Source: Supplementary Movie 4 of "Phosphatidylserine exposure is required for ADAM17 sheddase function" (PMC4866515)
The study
The authors use several cultured cell types to ask whether PS on the outer face of the plasma membrane is related to the cutting of membrane proteins by ADAM17 at the cell surface.

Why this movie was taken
PSA-3 is a mutant CHO-K1 (hamster) line lacking PS synthase 1 activity, so its PS content depends on culture conditions. These cells were grown with ethanolamine, which normalizes PS content; a companion movie shows cells grown without it. The cells were stimulated with the calcium ionophore ionomycin (1 µM). Green is pSIVA, a cell-impermeable dye in the medium that fluoresces only when bound to lipid bilayers and reports PS in the outer leaflet. Grey is a transmitted-light image. One panel, live confocal imaging, 60x objective with 2x zoom, at 37 °C, a frame every 30 or 60 s. The printed clock runs from 00:00 to 45:00, read as min:s. Cells were pre-incubated for 15 min before ionomycin; whether the clock includes this is not stated. Scale bar probably 10 µm, as in the matching figure.

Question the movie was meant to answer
Does the pSIVA signal on these cells change over the recording, and if so, when and where?

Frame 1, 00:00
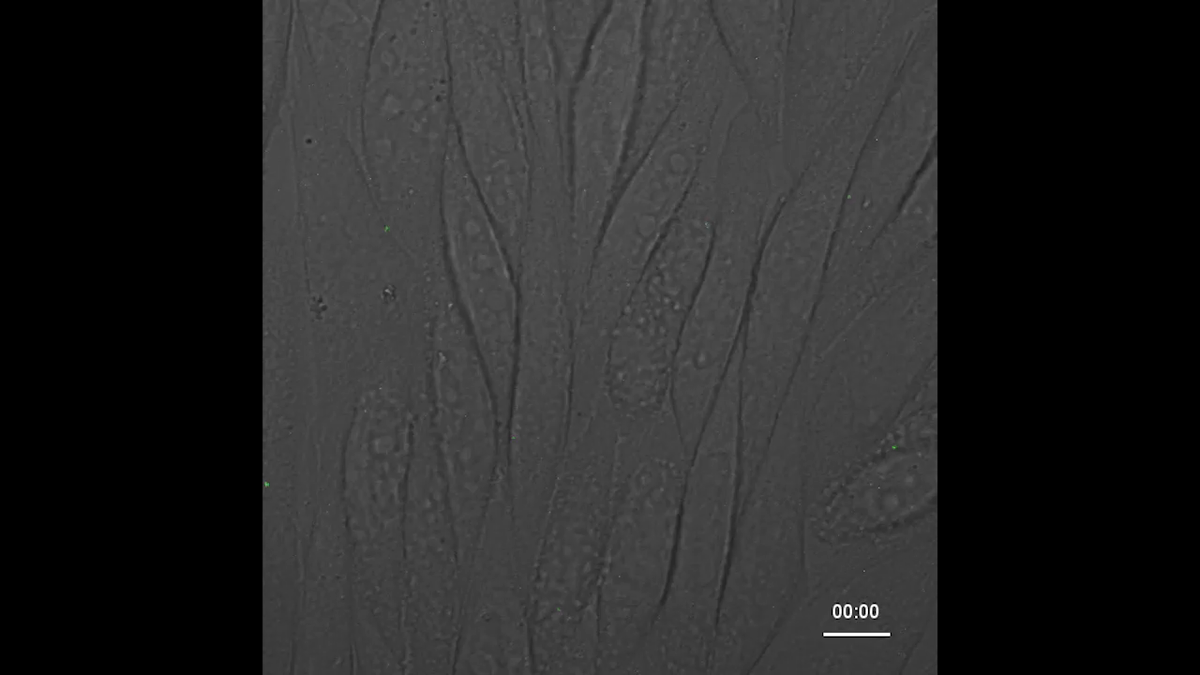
These PSA-3 cells are keeping nearly all of their phosphatidylserine out of pSIVA's reach, on the cytoplasmic side of the plasma membrane. They lie as a packed sheet of long, spindle-shaped cells, flat and intact, with small granules in some cells and pale, rounded bodies in others that are probably nucleoli. pSIVA marks only a few isolated specks, with no continuous outline on any cell; the specks could be debris, shed vesicles or tiny exposed patches.

In animal cells generally, ATP-driven flippases return PS to the inner leaflet. A large rise in cytosolic calcium inhibits them and opens scramblases such as TMEM16F (anoctamin-6), which let lipids run down their gradients in both directions. Ionomycin forces that calcium rise. Although these cells lack PS synthase 1, which makes PS from phosphatidylcholine, ethanolamine lets them build phosphatidylethanolamine, which PS synthase 2 converts to PS, so the inner leaflet should be well stocked.

The experiment asks whether that pool reaches the surface, where it might engage ADAM17 and favour shedding, which this movie does not measure. pSIVA cannot enter intact cells, so surface signal would report exposure, while signal filling a cell would suggest a ruptured membrane. Whether ionomycin is already present at this clock time is unclear, but the asymmetry looks intact.

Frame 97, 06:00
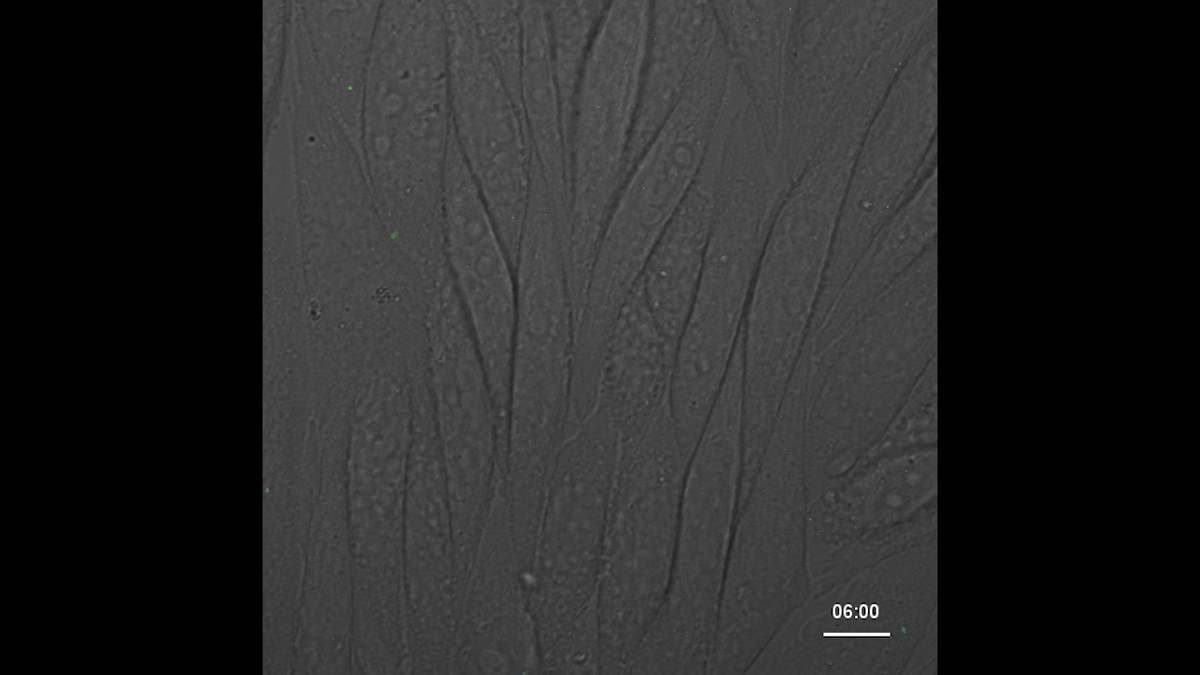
The PSA-3 cells still keep PS almost entirely off their outer surface: by 06:00 pSIVA has formed no outline on any cell. Its few specks flicker at the same few spots over the flat cells without spreading along a membrane, as bits of attached debris or shed vesicle would. No cell has filled with dye, so there is no sign of rupture either. The sheet stays flat and spindle-shaped, while granules in the vesicle-rich cells rearrange, as expected of living cytoplasm. One such cell, at the edge of the field, now has a small, smooth, rounded bulge beside its tip. It might be an early bleb, but it carries no pSIVA and is too isolated to call a response.

These minutes are most likely the 15 min pre-incubation, before ionomycin, so the silence would simply be rest. If the drug is already acting, it would mean a lag between calcium entry and scrambling. TMEM16F can be slow: in whole-cell recordings it needs minutes of raised calcium to open fully (PMC8395294), yet in Jurkat T cells PS reached the surface about 45 s after the calcium rise caused by ionomycin (PMC6345885). Exposure below pSIVA's detection limit is also possible.

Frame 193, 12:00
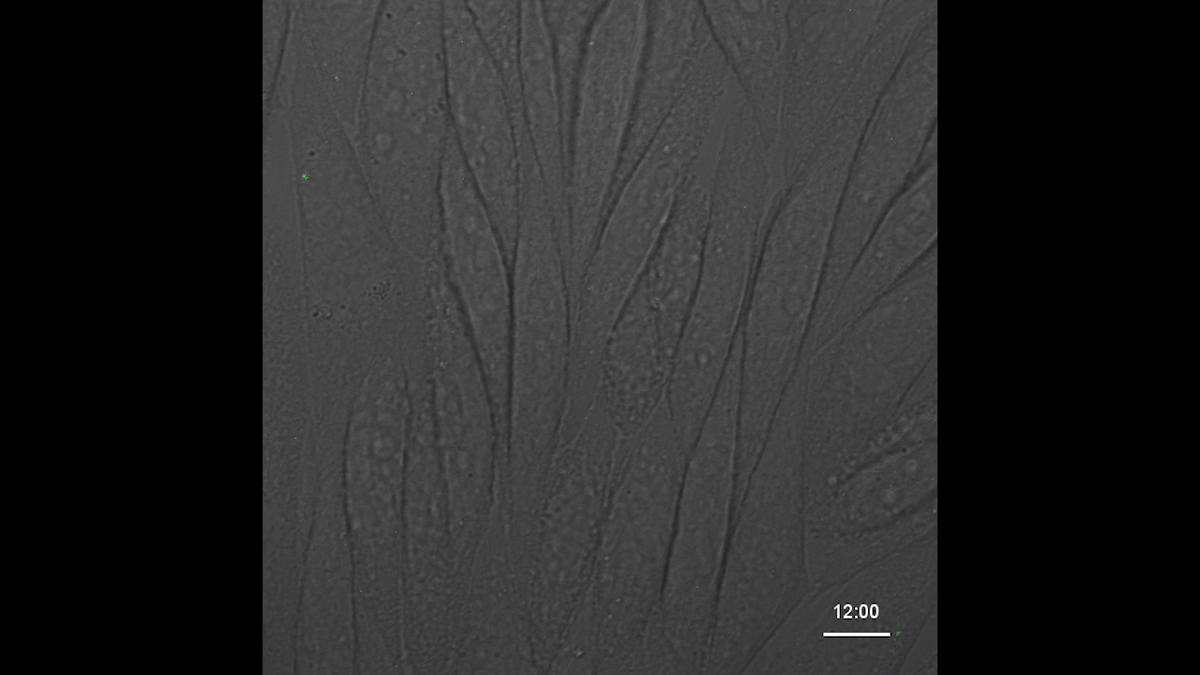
The PSA-3 cells are still holding PS asymmetry: through 12:00 pSIVA draws no outline on any cell and fills none. One speck stayed in place over a flat cell until about 10:30 and was then lost. Another, present over a neighbour on and off since the first minutes, dimmed and has now brightened again in the same spot. Neither spread along the membrane. Scrambling that takes over a whole surface should spread, so attached debris or shed vesicles remain the simpler reading.

The bulge at the edge cell's tip was gone by 06:30, so it was a brief protrusion or a passing object, not the start of sustained blebbing. From about 09:00 that cell shows a clearer row of granules along one flank, and the central vesicle-rich cell keeps its granules shifting. These are probably vesicles, though focus may contribute and small surface blebs are possible; none carries pSIVA.

Twelve minutes without any whole-cell response fits a resting sheet in pre-incubation better than a long lag after ionomycin. In that state flippases would be keeping ahead of any slow PS leak.

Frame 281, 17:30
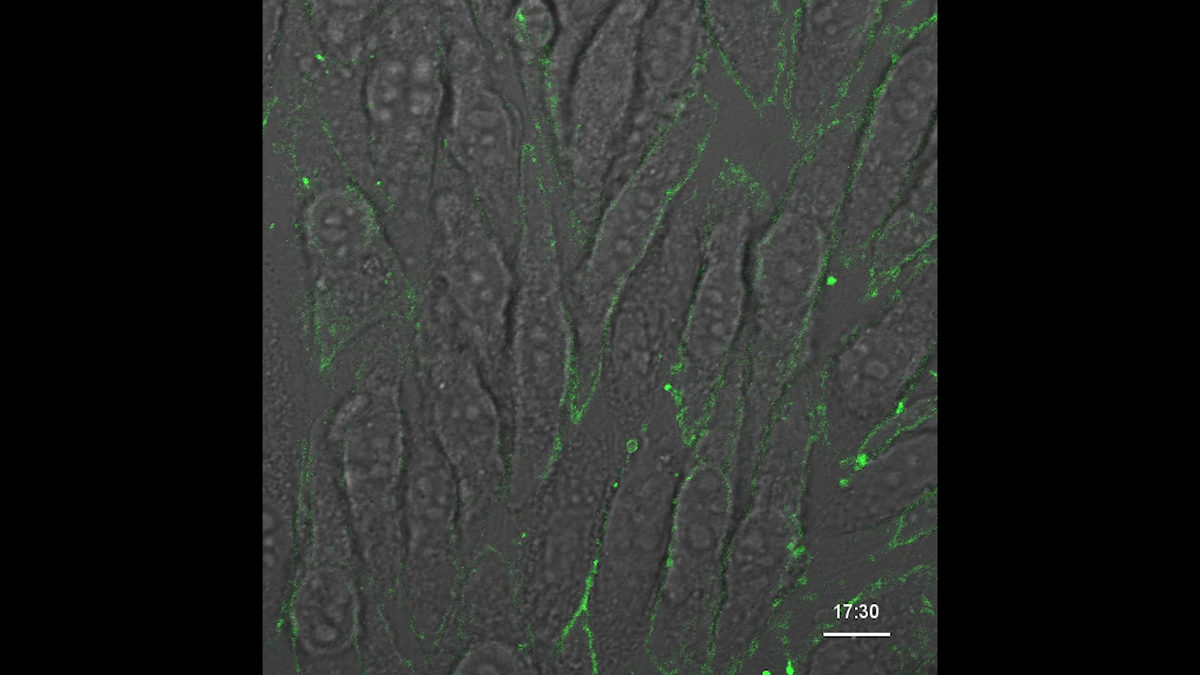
The PSA-3 cells have lost PS asymmetry abruptly. They stay silent through 14:30. At 15:00 pSIVA marks the first short stretches at a few tips and borders, by 15:30 it has many more, and by 17:30 it outlines many cells, unevenly and still weakly on some. Flippase block alone would probably leak PS more slowly, so this speed suggests a calcium-activated scramblase, possibly TMEM16F. The dye stays on edges without filling cell bodies, which indicates exposure rather than rupture.

Over the same minutes the cells thicken, turn granular and draw apart, opening gaps with pSIVA-lined borders. Calcium-driven actomyosin contraction probably does this, though a focus shift may exaggerate the relief. Bright knobs and one small pSIVA-ringed sphere look like blebs or vesicles with PS on their outer face.

Shape and lipid changing together from 15:00 suggest the clock includes the 15 min pre-incubation. PSA-3 cells without ethanolamine and HaCaT keratinocytes, recorded with the same protocol, also respond between about 15:30 and 16:30. The earlier quiet was then rest, and exposure began within about a minute of ionomycin, as in Jurkat T cells, where PS appeared about 45 s after the calcium rise (PMC6345885).

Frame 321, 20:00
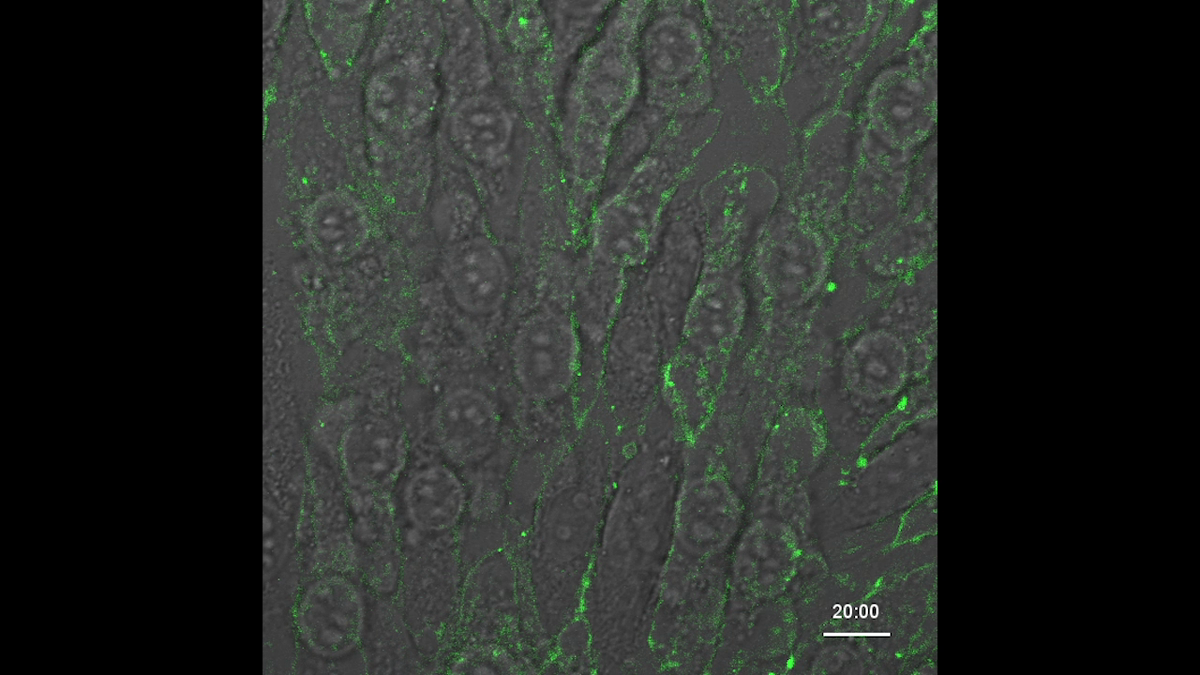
The PSA-3 cells are now exposing PS over much more of their surface. pSIVA spreads from cell margins into fine patches across many cell bodies, as expected if scrambling continues and dye binding accumulates. Exposure is still uneven, with some spindle-shaped cells nearly dark beside strongly marked neighbours, perhaps because calcium load or scramblase activity differs.

The patches around several nuclei could be plasma membrane doming over them in the optical section. Dye entry and binding to internal membranes is possible, but no cell fills uniformly, so rupture is not established.

Cell shape changes too. Many nuclei become rounder, with clearer nucleoli, suggesting swelling or loss of cytoskeletal tension, though focus may contribute. In one central cell a smooth outline develops a step by 19:00 as its body gathers around the nucleus. A neighbour's end balloons from about 19:00 into a clear, smooth-walled bulge, probably a bleb where membrane has parted from the actin cortex. The bulge's rim carries only faint pSIVA, so blebbing and strong PS exposure need not coincide.

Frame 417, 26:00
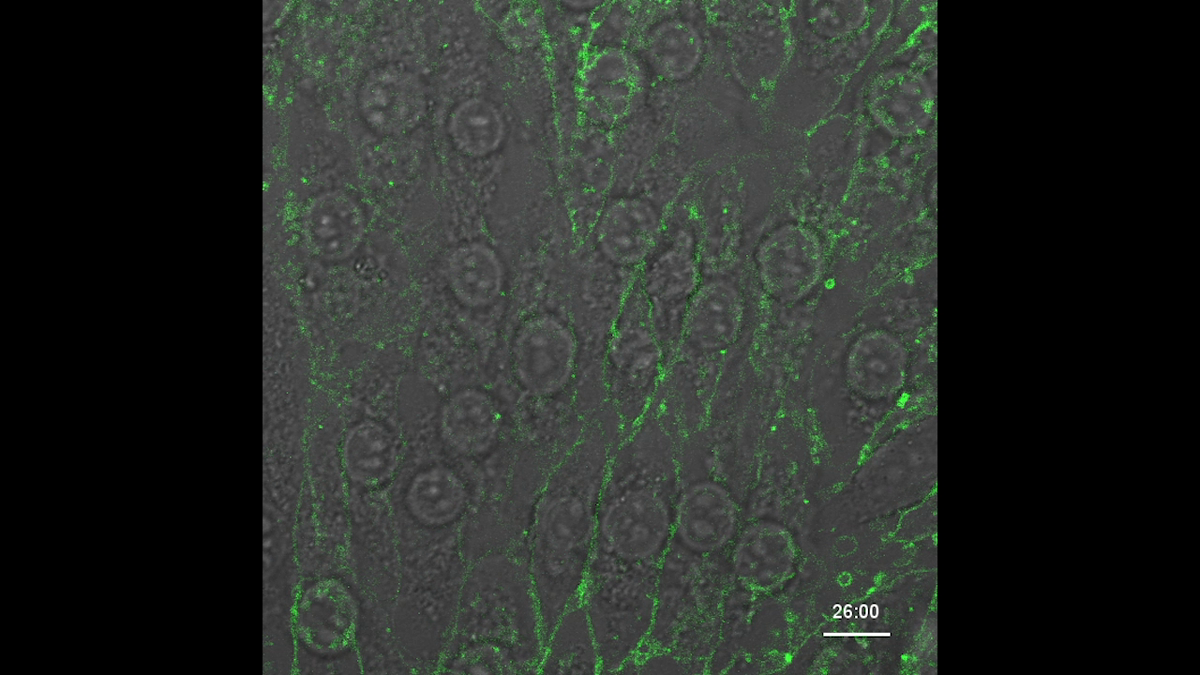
The PSA-3 cells keep PS exposed, but total pSIVA signal no longer climbs as it did: it rises only slightly to about 22:30, then holds or slips. Exposure now spreads to late responders. Central spindle-shaped cells that were nearly dark gain fairly continuous outlines between about 21:00 and 26:00, so their delay was probably a slower calcium rise or scramblase activation rather than a lack of PS. Elsewhere, patches over several cell bodies thin out, perhaps through membrane rearrangement or shedding, though focus or bleaching could contribute.

Cell edges lose relief while nuclei stand out as rounder discs, including in the late cells, which fits continued swelling and cytoskeletal loosening. The clear bulge broadens and its rim fades by 26:00, so it flattened, burst or left focus. Near the scale bar a small pSIVA-ringed sphere is clear from about 21:30 and a larger, fainter one from about 24:00, probably released vesicles or detached blebs.

In the upper cell and the lower-left cell pSIVA strengthens around and across the nucleus, severalfold in the latter. A doming surface could explain this, but dye reaching internal membranes is now harder to dismiss.

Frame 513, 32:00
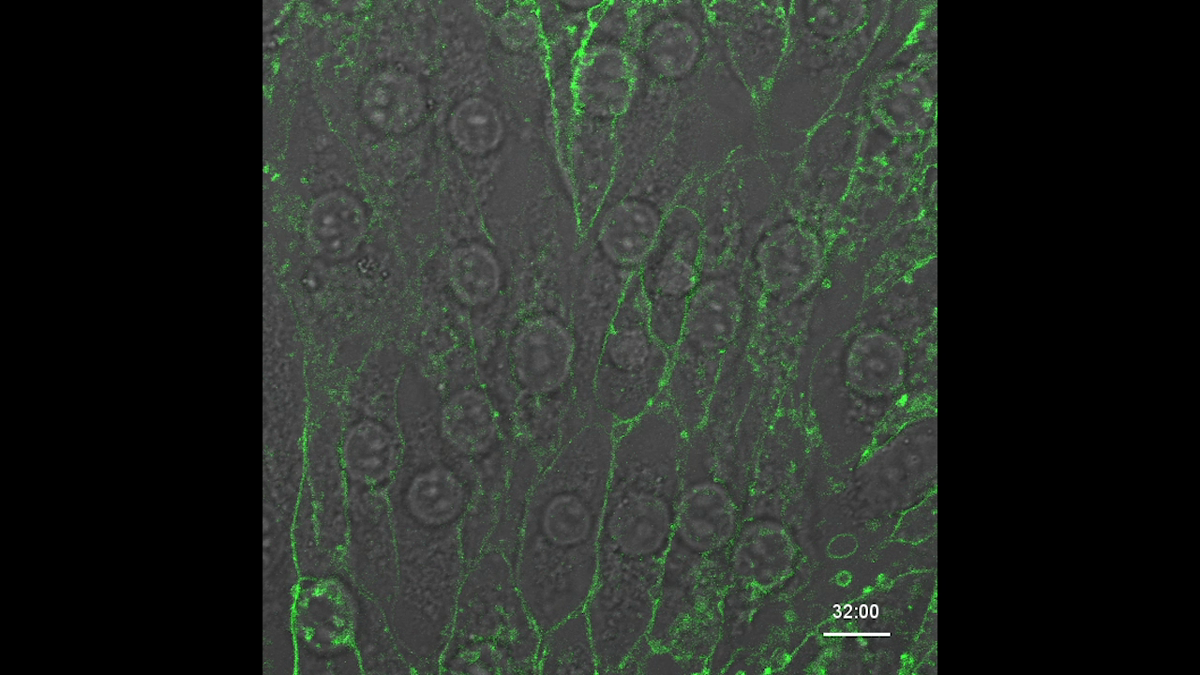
The PSA-3 cells go through a second rise in PS exposure, so flippases have not restored asymmetry 17 minutes after onset. After its pause, total pSIVA signal climbs by about a fifth between 27:00 and 31:00 and then levels off. A few cells supply most of it. Margins of an upper cell roughly double from 26:00 to 32:00, and the lower-left cell's outer margin nearly triples while clumps around its nucleus strengthen. Slow scrambling in cells that lagged is likely; a delayed second calcium rise is a guess.

The central cells do not share in this. Their outlines become less patchy, thinner and more continuous, perhaps through lateral lipid diffusion and smoothing of folded membrane, and the cell below them begins to lose signal.

The late-responding central cells also lose their tapered, ragged shapes. One rounds off at its upper end by about 29:00, while another broadens sideways and its nucleus resolves into a smooth disc. Calcium-driven swelling and loosening of the actin cortex would explain this, although focus affects nuclear clarity. Near the scale bar, a faint pSIVA-ringed vesicle enlarges beside a smaller one of steady size. Limited dye entry at the lower-left nucleus remains possible, but no cell fills uniformly, so widespread rupture is unsupported.

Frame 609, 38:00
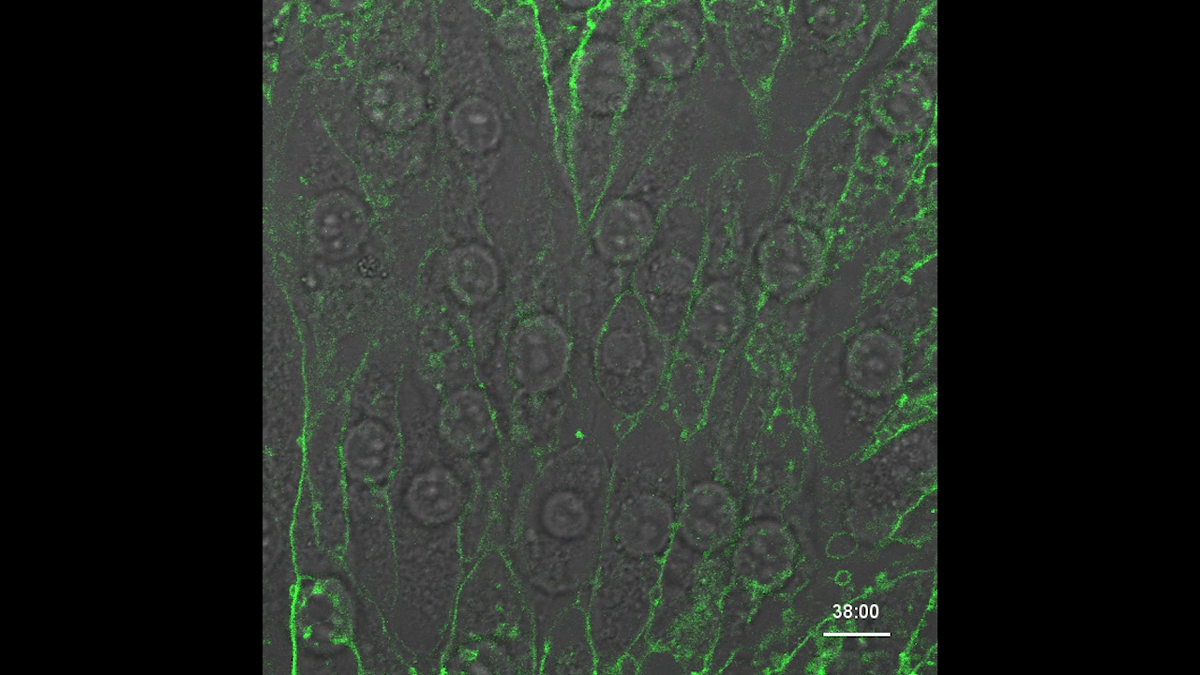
The PSA-3 cells still expose PS 23 minutes after onset, with total signal steady, but exposure is shifting between cells. In the central late responders, pSIVA outlines become thinner and fainter, falling by about a third, as the lower cell broadens to an oval and its granular nucleus resolves into a smooth disc. Continued swelling could unfold and stretch the membrane, leaving less of it per length of edge; shedding or a local focus change could add to this. Bleaching or renewed flippase activity across the sheet seems unlikely, because the lower-left cell's outer margin strengthens by over a third meanwhile.

Below the oval, another cell draws in its tapered lower end. Its pSIVA-lined margin leaves the pointed tip after 32:00 and by 37:00 curves beneath the nucleus, some 5 µm closer to it, then loses most of its label. Cortical contraction against weakened adhesion is the probable cause.

A smooth cell near the right edge, unchanged in shape through the first wave, turns granular at about 35:30. Its neighbours made the same change at onset, so this is probably a cell responding some 20 minutes late. pSIVA around it has risen only slightly so far.

The ringed vesicles persist, and pSIVA still fills no cell, so widespread rupture remains unsupported.

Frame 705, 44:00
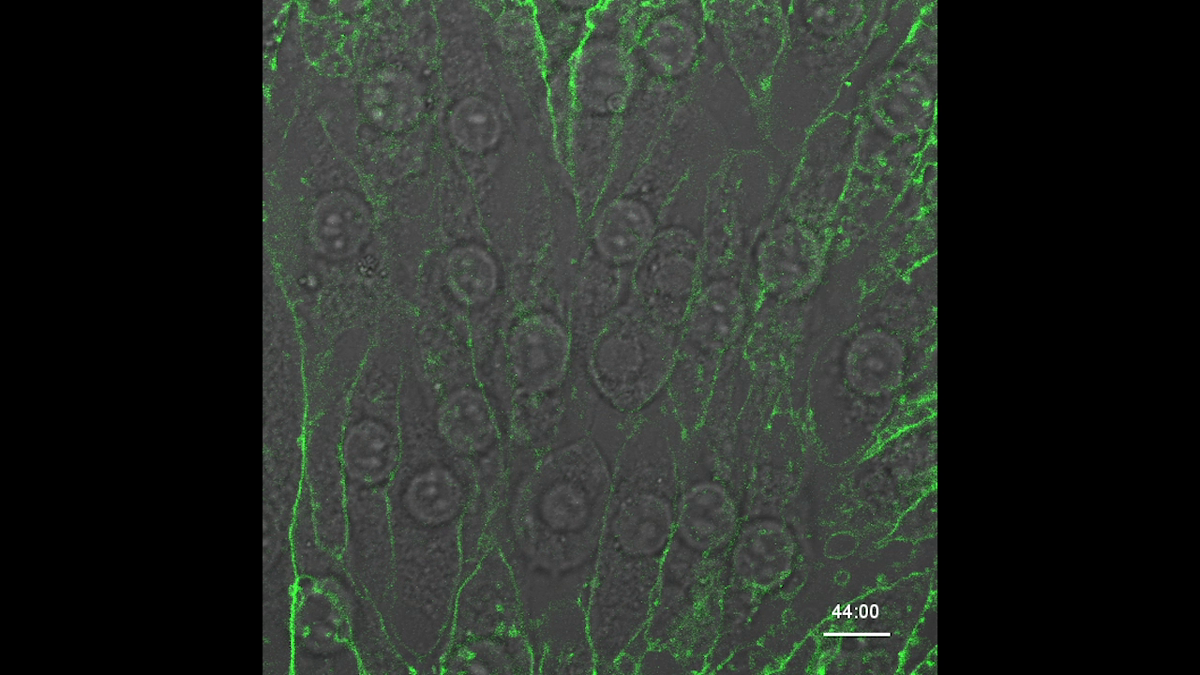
The PSA-3 cells still expose PS about 29 minutes after onset, with total signal unchanged and no sign that flippases are restoring asymmetry. The late cell at the right edge now joins in: pSIVA over and around it rises by about half from 38:00 to 44:00, spreading as patches after the granular change. Shape changed minutes before strong exposure here, as it did in the central late responders.

Several central cells round up. The cell above the central oval gains a distinct rounded border around its nucleus between 39:00 and 40:00. The oval cell itself broadens and its pointed upper end becomes blunt. The cell below, whose lower end had drawn in, now shows a border around its whole body. Cortical tension overcoming weakened adhesion is probable, with swelling contributing.

These rounding cells carry only thin, partly broken pSIVA outlines, so shape change and strong exposure again do not coincide. The lower-left cell's perinuclear clumps also fade by about a fifth while its outer margin keeps strengthening, so bleaching alone cannot explain the loss; membrane rearrangement or focus could. The ringed vesicles persist, and no cell fills uniformly with dye, so sustained surface exposure remains the best reading, although limited local entry cannot be excluded.

